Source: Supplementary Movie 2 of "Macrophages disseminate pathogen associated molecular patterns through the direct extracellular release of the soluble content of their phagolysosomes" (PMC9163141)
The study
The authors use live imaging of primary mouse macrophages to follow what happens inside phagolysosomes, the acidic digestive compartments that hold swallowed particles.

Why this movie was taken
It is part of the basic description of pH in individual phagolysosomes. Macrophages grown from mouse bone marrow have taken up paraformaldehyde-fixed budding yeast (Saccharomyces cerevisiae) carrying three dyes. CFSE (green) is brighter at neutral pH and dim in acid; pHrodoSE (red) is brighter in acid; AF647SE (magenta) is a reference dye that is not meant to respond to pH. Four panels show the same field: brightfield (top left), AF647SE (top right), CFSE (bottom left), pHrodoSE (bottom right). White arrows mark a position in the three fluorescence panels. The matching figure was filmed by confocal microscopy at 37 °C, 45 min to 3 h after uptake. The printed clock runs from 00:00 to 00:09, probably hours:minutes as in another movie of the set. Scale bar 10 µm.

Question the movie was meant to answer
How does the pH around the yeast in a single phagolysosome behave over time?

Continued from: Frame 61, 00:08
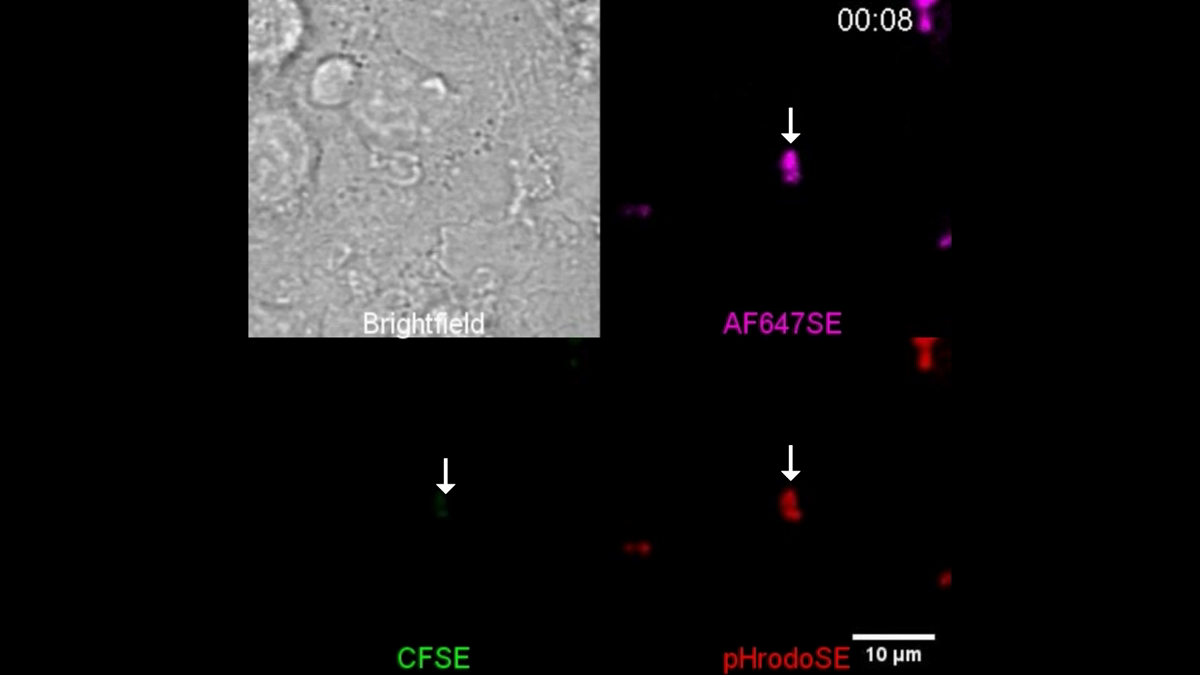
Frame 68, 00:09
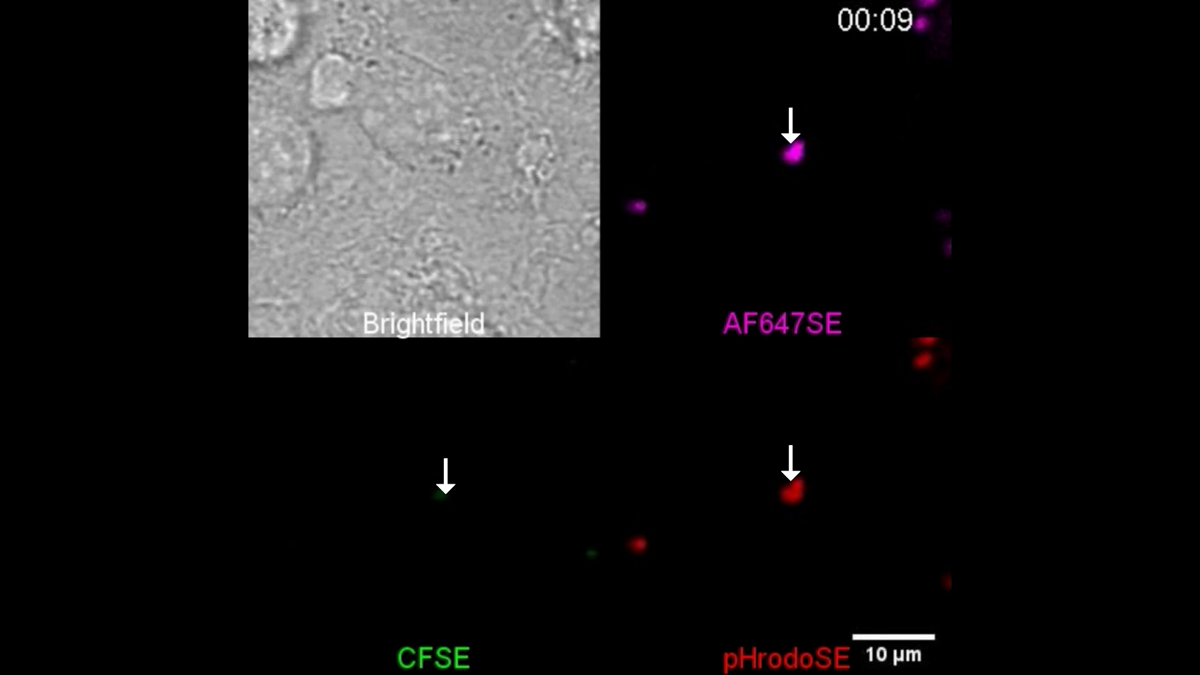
The phagolysosome near the arrow keeps its recovered acidity: pHrodoSE stays strong and CFSE faint, with no second flash at this reading. Its yeast, now about 3 µm long with no separate dimmer lobe, has moved about 1.5 µm, probably by turning end-on or leaving part of itself outside the slice. Over these minutes it therefore holds an acidic state with one visible excursion, as expected if V-ATPase pumping restores pH after a leak. One single-frame flash cannot establish that cause.

At the far side, a small piece has come into view with CFSE, faint AF647SE and no detectable pHrodoSE, while a piece about 4 µm away keeps pHrodoSE without CFSE. Its CFSE relative to AF647SE is close to that of the lobe that flashed and far above that of the acidic yeast, and here pHrodoSE is missing as well. Focus alone would not readily produce this, so it is a second candidate for yeast in a less acidic compartment, either neutralised or not yet acidified. It may instead carry little pHrodoSE or have moved between channels, and with no earlier view of it no change in pH can be claimed.

The neighbouring pair appears as essentially one acidic spot, by closing up or by overlapping in the line of sight, which gives no support to fission. In brightfield, the macrophage folds flatten or leave focus.

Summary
Macrophages hold fixed yeast in phagolysosomes. In general, V-ATPase pumps protons into these compartments, and the balance of pumping, leak and proton consumption sets their pH [PMC7829662]. The dyes on the yeast report this: pHrodoSE brightens in acid, CFSE dims, and AF647SE shows how much dyed material is in focus.

From 00:00 to 00:06, the phagolysosome near the arrow stayed acidic, with strong pHrodoSE and faint CFSE, while its yeast turned and shifted by up to about 1 µm per minute. Small CFSE changes there mostly rose and fell with the other two dyes, as focus would produce. One lobe of the yeast, dimmer in AF647SE, was throughout the richer in pHrodoSE and poorer in CFSE relative to AF647SE. At 00:07, CFSE in that lobe peaked about sevenfold higher without an AF647SE rise, while pHrodoSE stayed strong. By 00:08 it had fallen by about nine-tenths, leaving a faint spot, and at 00:09 CFSE was still faint. This fits a brief proton loss followed by re-acidification, but neither step's mechanism was measured. The neighbouring pair, about 15 µm away, stayed acidic throughout, separating, closing, reopening and finally appearing as one spot. Macrophage margins rearranged throughout, so cell movement may have helped move the compartments.

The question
The movie answers partly. The marked phagolysosome is acidic in nine of ten readings over nine minutes, with one apparent excursion toward neutral at 00:07, bracketed by acidic readings at 00:06 and 00:08. The neighbour shows no such flash, so if the excursion is real, one compartment can lose and regain acidity independently of another. The companion movie of fixed S. aureus shows the same kind of event: two touching cocci flash in CFSE at one reading while the others stay dim, with pHrodoSE only modestly lower. That makes a real pH rise more likely here, although in this movie pHrodoSE does not fall visibly, and movement between channel captures or a dye-rich fragment is not excluded. With no calibration and one-minute sampling, neither the size nor the exact duration of the change can be given, nor whether it recurs.

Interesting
First, the 00:07 flash was confined to one lobe, the one that had looked more acidic. Since protons should equilibrate quickly within one lumen, the lobes may occupy separate compartments, or carry different dye loads. Confidence is low. A membrane marker such as LAMP1-fluorescent protein, with fast simultaneous-channel 3D imaging, would test this. Brief pH flashes in phagosomes with growing Candida were attributed to repairable tears [PMC6134096], but fixed yeast cannot grow, so the macrophage would have to open or damage the compartment in another way. A damage reporter such as galectin-3, a lumenal tracer to detect escape of contents and a V-ATPase inhibitor could probe how pH is lost and restored. A companion movie of bead phagolysosomes shows soluble products lost abruptly as pHrodoSE drops, so release of contents is worth testing here too.

Second, at 00:09 a far-side piece shows CFSE and faint AF647SE without detectable pHrodoSE, near a piece with pHrodoSE. Its CFSE relative to AF647SE is close to that of the flashing lobe, so it is the other candidate for a less acidic compartment, but it could have lost or never carried much pHrodoSE, and it is seen only once. Confidence is low; longer tracking and in-cell pH clamping with nigericin would separate these.

Third, the neighbouring pieces, touching at first, separated to about 3.5 µm, then approached to about 1 µm and reopened while staying acidic. They may share one deformable lumen or be tethered vesicles. I am confident of the reversible spacing, not its cause. Membrane imaging, lumenal-dye photobleaching and microtubule disruption would help.

